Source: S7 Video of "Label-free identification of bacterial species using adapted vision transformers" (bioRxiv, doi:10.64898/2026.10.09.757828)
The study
The authors film bacteria in narrow microfluidic traps, with medium flowing past, and train deep learning models to name the species from the images alone. A constriction at one end of each trap lets medium through but stops bacteria escaping.

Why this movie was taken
It is one of a set showing one isolate each at different simulated numerical apertures (NA), to mimic coarser optics. It shows Staphylococcus aureus, clinical isolate EL4667, from the Clear medium dataset (precultured in Mueller–Hinton medium, imaged at 30 °C). Phase contrast only, no stain or fluorescent label. The 15 panels are labelled by NA: far left is NA 1.45, unfiltered (100× oil objective); the others, from 1.40 down to 0.10, are Fourier-filtered to remove fine spatial detail. The filtering approximates lower resolution, not complete lower-NA phase-contrast imaging. One frame every 2 min, 0 to 118 min (printed clock). No scale bar; cropped trap images are about 1.45 µm wide.

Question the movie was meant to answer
What do the cells in the trap look like and do over time, and how much of this can be seen at each simulated NA?

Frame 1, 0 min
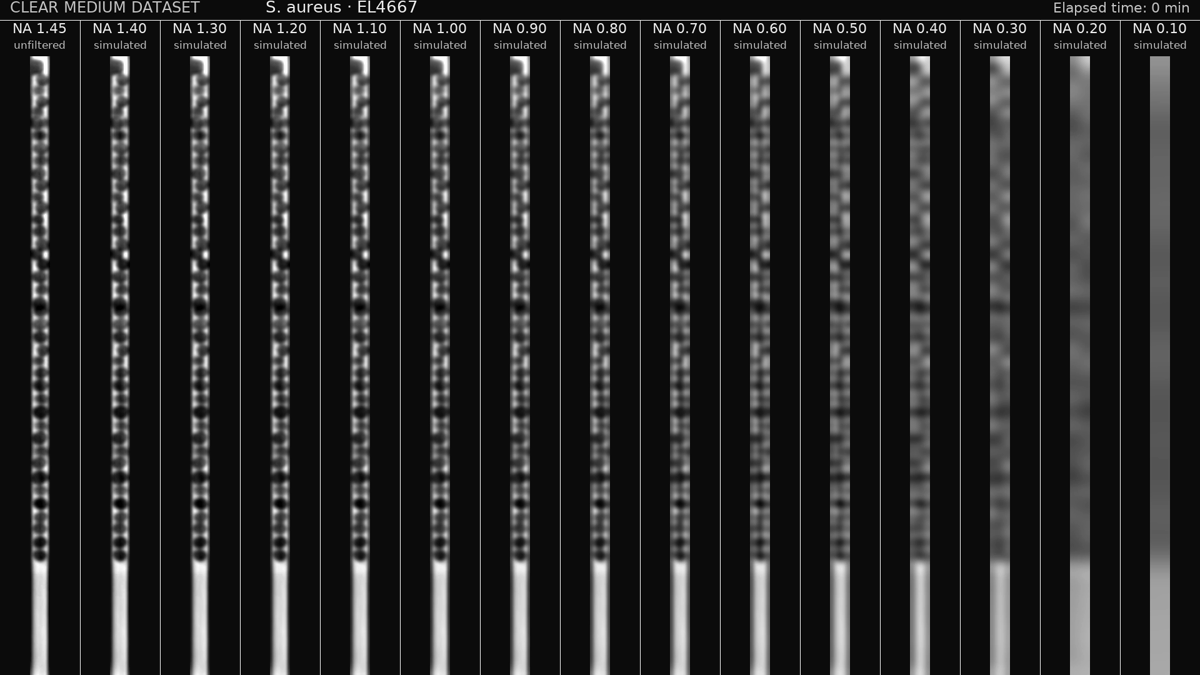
The trap holds a dense column of *Staphylococcus aureus*, a non-motile, roughly spherical bacterium about 1 µm across, fed by medium flowing past. Each cell builds a wall septum across its middle, then splits rapidly into two daughters. In other work, successive division planes tend to be perpendicular, which gives clusters in open space; here the narrow walls should force daughters into a file or a staggered double row. Because the constriction retains cells while medium passes, growth can be read as the column advancing into the free part of the trap.

At 0 min the cells already fill about four-fifths of the visible length, ending at a sharp front with cell-free medium beyond. The cells appear phase-dark because they are denser than the medium. Some round bodies sit singly across the channel, while others are paired or staggered with bright gaps between them. Some pairs are probably recent daughters, but septa cannot be identified securely, and one frame cannot show whether the cells are growing.

All panels show the same cells. Single cocci remain separable down to mid-range NA, blur together around 0.50–0.40, and at 0.10 only the occupied and empty regions differ. The movie will test whether growth and division stay readable as that detail is lost.

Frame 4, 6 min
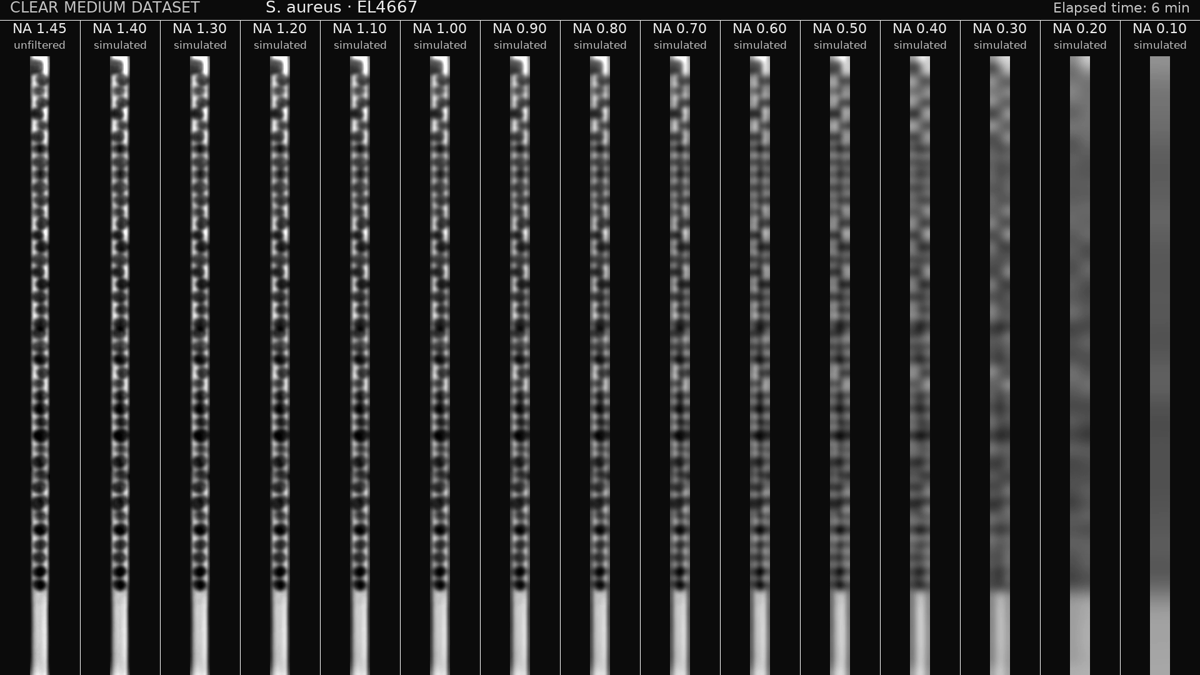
The *S. aureus* column is lengthening as a packed file, consistent with growing cocci pushing one another toward the free medium. The front keeps moving outward, making the occupied region roughly 6% longer in 6 min, but more than half of that advance comes in the first 2 min, with smaller steps after.

The lengthening is uneven. In that first step nearly every coccus shifts outward together by about one cell width, and roughly two-thirds of the shift arises within the innermost fifth of the column, where blurred, overlapping cells settle into a clear zigzag. Nearer the front, recognisable dark cells keep their order and the spacing between them widens by only 2–3% over the 6 min, which fits gradual enlargement. Growth alone would probably not come in such a burst, so crowded cells at that one inner site have likely slipped into a longer packing and pushed the rest along, releasing stored pressure; a flow-driven shift is possible too. No division can be followed securely: the two cells at the front remain two, barely changed.

The advance is still readable at NA 0.10, but the local repacking is not.

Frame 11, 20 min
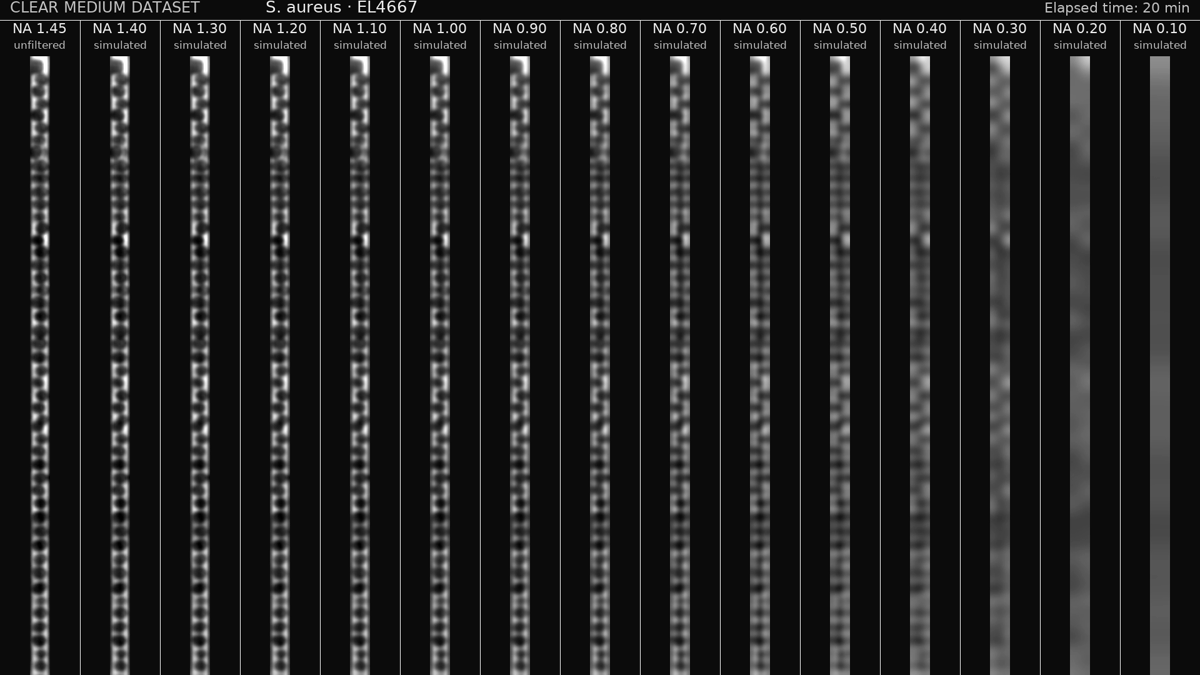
The *S. aureus* cocci have pushed their column past the open end of the viewed trap. The front moves in bursts: about 4% of column length between 6 and 8 min, only about 2% more until 14 min, then another 7%, some three cell widths, between 14 and 16 min, and out of view by 18 min. Smaller shifts follow.

Total lengthening since 6 min is at least 16%, enough to suggest growth, though packing changes make this a poor measure of biomass. Each burst starts at a different place. From 6 to 8 min only the cells nearest the front jump, as broad dark bodies just behind them give way to one or two extra, paler cocci; from 14 to 16 min the jump starts in mid-column, where broad dark bodies give way to a zigzag with wider gaps. Continuous wall synthesis probably builds pressure against the constriction and side walls, until a jammed spot yields and everything beyond it slides. The dark bodies may have been cells overlapping in depth that come into one plane; division could also contribute.

The leading pair remains two cells through 16 min, and no septum or daughter separation is secure. With the front gone, NA 0.10 loses its growth readout, while higher NAs still show repacking.

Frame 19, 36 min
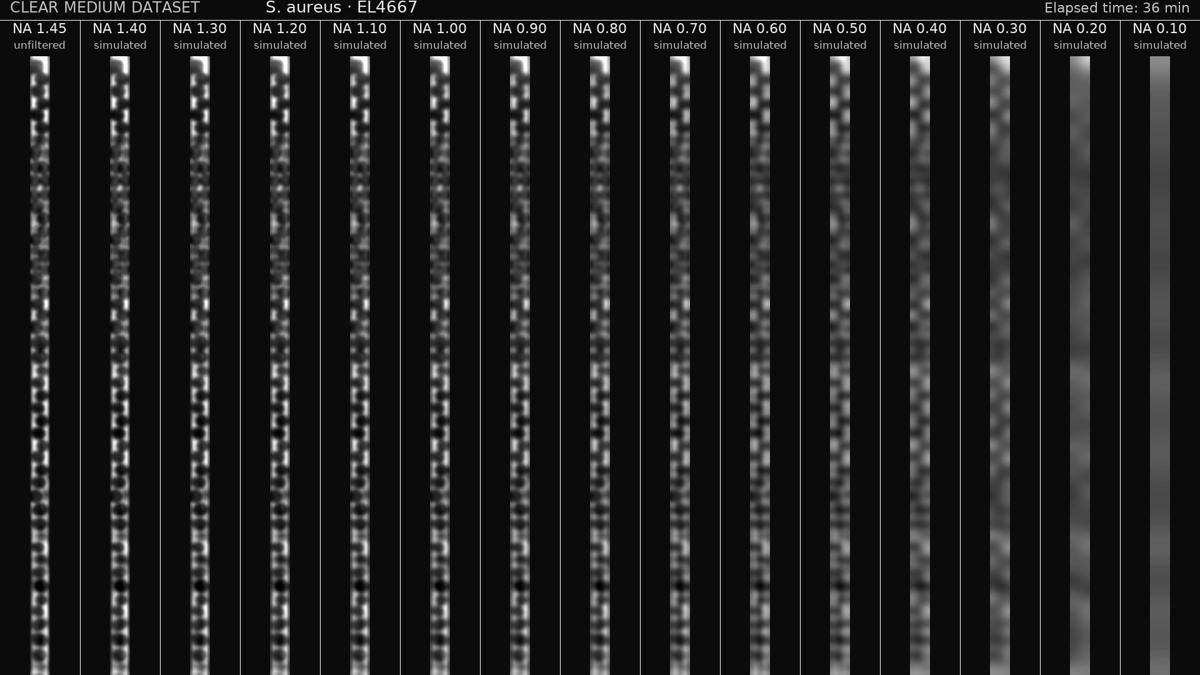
The *S. aureus* column now behaves differently along its length: the outer half slides and buckles, while the inner third crowds in place. Between 20 and 26 min the outer cocci slide outward by about three cell widths in three successive steps, while the inner third stays still. As they slide, the nearly single file in the outer half gives way by 30 min to staggered cells with wide gaps along alternate walls. Their spacing along the channel hardly changes, so this is a change of arrangement more than a loosening. After 26 min the sliding slows, and a recognisable dark coccus creeps outward by only about one cell width between 28 and 36 min.

From about 30 min, the inner third loses its orderly cells and gaps, becoming a low-contrast mosaic of small, poorly bounded bodies. Continued growth against jammed neighbours is probably pressing cells over one another in depth. Septation producing smaller daughters could add to this, but no septum or separation can be followed. The few innermost cells barely change, so they are probably wedged in place, and crowding is not uniform even there.

The outer stagger survives to about NA 0.40, but the mosaic's fine units merge by roughly 0.60–0.50. At 0.10, only a faint, diffuse darkening of the inner third hints at the crowding.

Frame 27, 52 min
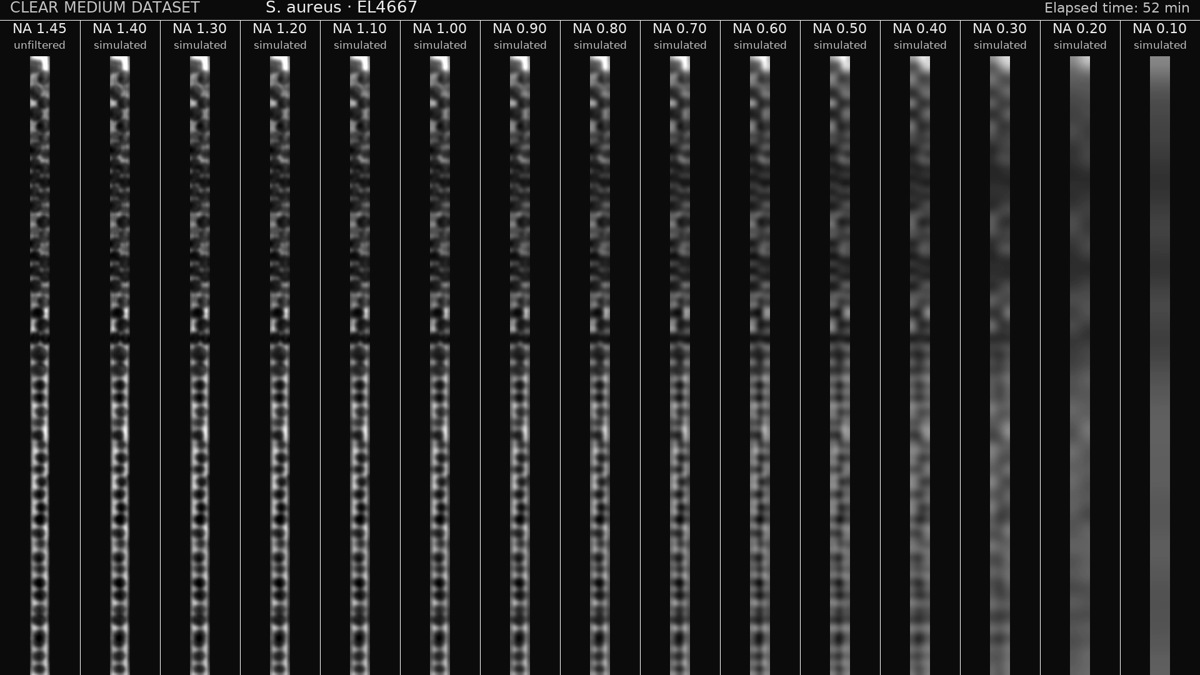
The outer half of the *S. aureus* column surges outward and straightens into a nearly single file, while the inner half becomes more densely crowded. The stagger is mostly intact at 38 min. By 42 min cocci near the open end are lining up, and between 42 and 52 min they slide outward by about eight cell widths, with nearly two-thirds of that by 46 min. Mid-column cells move about half as far, and the straight file reaches them by about 50 min. A file needs more length per cell than a zigzag, so the escape of outer cells probably relieved pressure there first and let those behind draw out into line. Division along the channel could also add cells to the file, but no septum or separation can be followed.

Deeper in, a pair of bright gaps marking the edge of the crowded zone shifts outward by only about half a cell. Growth behind it is probably being stored as overlap in depth, because friction with the walls resists sliding. The mosaic now extends almost to the innermost cells, whose bright gaps have mostly closed, so "wedged in place" no longer fits them.

Cocci in the file blur together by about NA 0.40. Yet even NA 0.10 now shows the dense inner half as clearly darker, a coarse packing readout that was only faint at 36 min.

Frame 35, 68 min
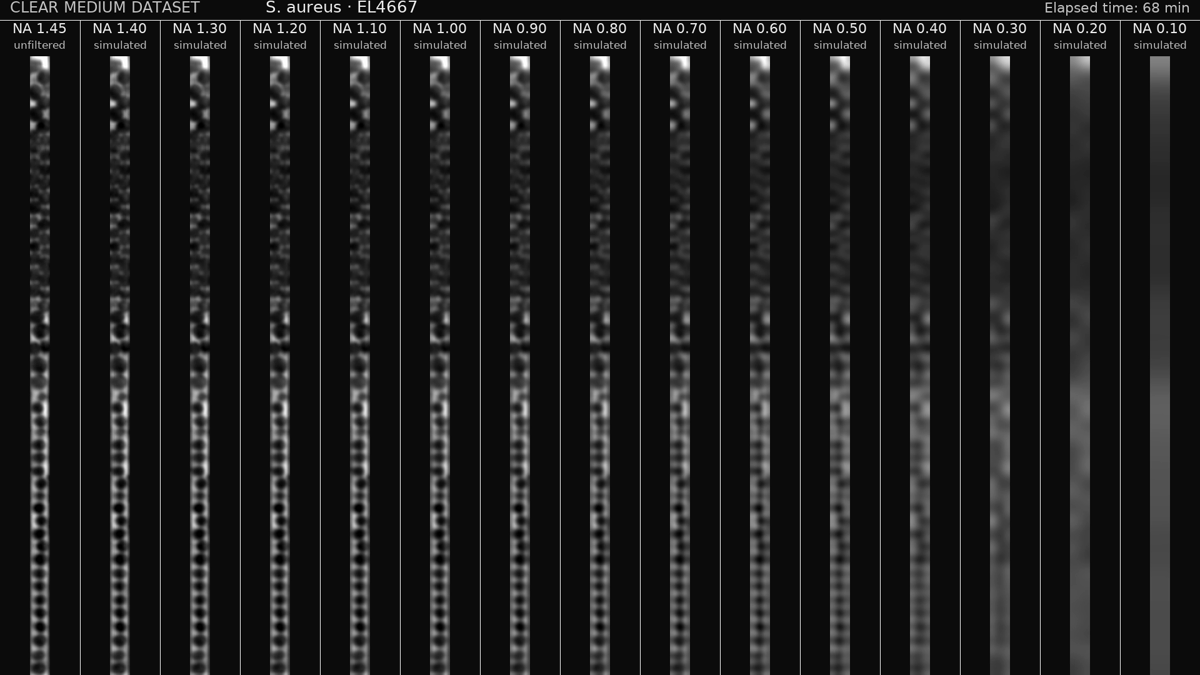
The crowded inner *S. aureus* cells keep packing while the outer file slides past a junction that barely moves. A recognisable bright gap in the file travels outward by nearly three cocci, about one in the step from 60 to 62 min and most of another from 62 to 64 min, after which sliding almost stops. In the first step a small, pale coccus appears where the file begins, with a second bright gap beside it, and everything beyond is displaced by one cell width; in the second, a very dark coccus farther along gives way to two paler ones. Meanwhile the inner junction advances less than one cell over the whole interval. Growth has probably squeezed overlapped cocci into the plane of the file, pushing it outward as friction gave way. Division could supply the extra cells, but no septum or separation can be followed.

Behind the junction, a round coccus still distinct at 52 min dissolves into a darker, more uniform mosaic, probably more overlap in depth. The innermost cells instead regain clear gaps by about 62 min, so their closure was reversible repacking.

At NA 0.10 the dense zone's edge is sharper and farther out, but the slips that accompany it cannot be traced to cells.

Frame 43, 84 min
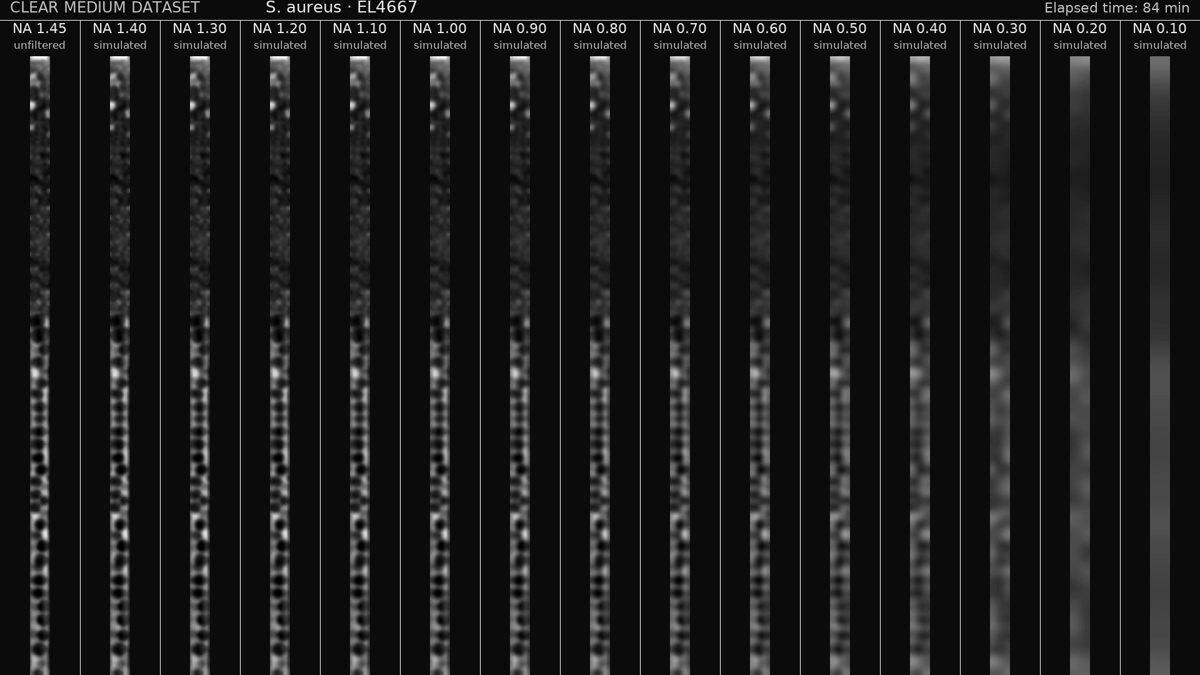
The straight outer file of *S. aureus* breaks up as its inner part slips back toward the constriction. Until about 74 min the file hardly moves. By 76 min a large round coccus just outside the crowded zone loses its dark outline, and the cocci next to it in the file then move inward as a block, by about 1.3 cell spacings (roughly 1.2 µm) by 80 min, most of it between 76 and 78 min. Cells farther out stay put, so the break opens midway along the file, where a very dark coccus is replaced by several paler, offset ones. The vanished coccus has probably lysed or been squeezed out of the plane, and its neighbours moved into the space, driven by pressure from farther out or by flow toward the constriction; the movie cannot separate these. The offset cells could be an overlapped pair unpacking or separated daughters, but no septum can be followed. By 82 min offset cocci with wide gaps extend toward the open end, so the single file was a temporary packing.

The crowded zone's outer edge retreats inward by about two cocci, consistent with that loss and inward shift. Deeper, the mosaic becomes finer and darker, and gaps beside the innermost cells start to shrink between 82 and 84 min, suggesting continued compression.

NA 0.10 shows the retreat but not the slip; the offset cells blur together by about NA 0.40.

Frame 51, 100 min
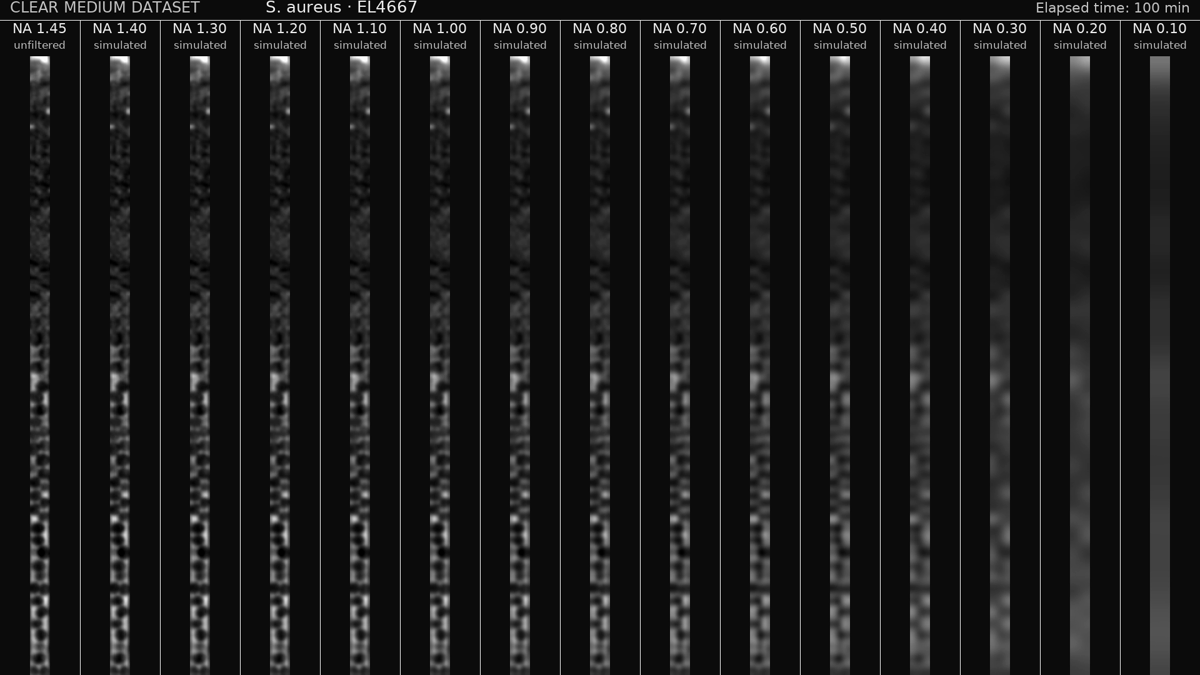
The *S. aureus* column has nearly stopped sliding, so continued growth is probably being absorbed by compression. Two bright gaps bracketing the middle of the column move outward by no more than about half a coccus in 16 min. Between them, paired cells and a broad round coccus give way to smaller bodies, with a blurred patch forming by about 90 min and persisting. Overlap in depth could explain this, as could septation into smaller daughters, but no septum or separation can be followed.

The crowded zone also regains ground: round cocci at its outer edge dissolve into mosaic over about two cell widths, so its retreat was temporary. Most gaps among the innermost cells shrink or close, chiefly in one step between 86 and 88 min, consistent with pressure reaching back toward the constriction. Only near the open end do cells clearly loosen, where a zigzag opens by about 90 min and remains.

NA 0.10 shows the dark zone broadening inward and outward, but not the stalled landmarks or finer bodies.

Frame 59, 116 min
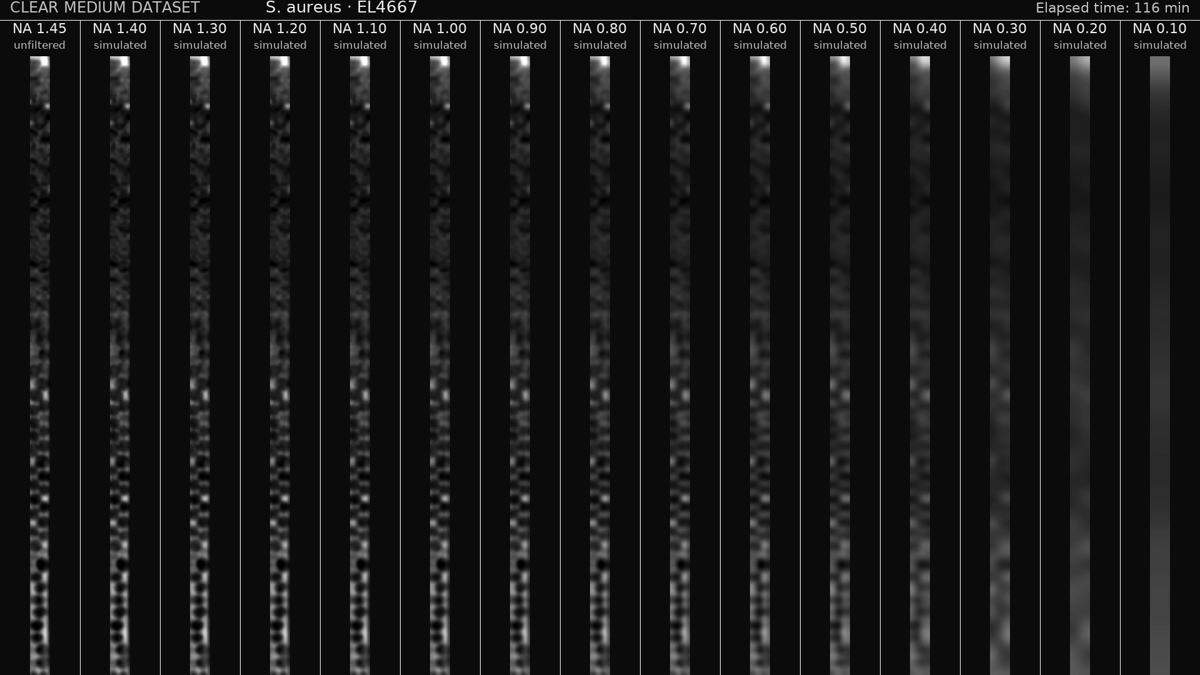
The *S. aureus* column gives way again near the open end, while growth behind keeps compressing the inner cells. A dark coccus in the outer third barely moves until 108 min, shifts outward by nearly half a cell by 110 min, and ends about three-quarters of a cell from where it began. Gaps progressively nearer the middle move less. The outer cells have probably slipped past wall friction, with neighbours behind relaxing partway into the space. Over the same step, the loose zigzag beyond that coccus becomes a tighter series of cells without its earlier wide break, so outward sliding does not always loosen the packing.

The slip coincides with changes deeper in. At 110 min an intensely dark, rounded body appears against one wall at the crowded zone's outer edge, persists at 112 min and is gone by 114 min; it may be cells stacked in depth or foreign material, and cannot be identified here. The innermost cells open new gaps at 110 min, then shift inward by about a quarter of a cell by 112 min. Such near-simultaneous changes suggest a pressure change felt along the trap, from the jammed cells or from the flow.

At the crowded zone's outer edge, round cocci lose contrast from about 106 min and blend into the mosaic over roughly two cell widths. Overlap in depth or smaller daughters could explain this; no septum or separation can be followed.

NA 0.10 shows the dark zone spreading outward, but misses the slip.

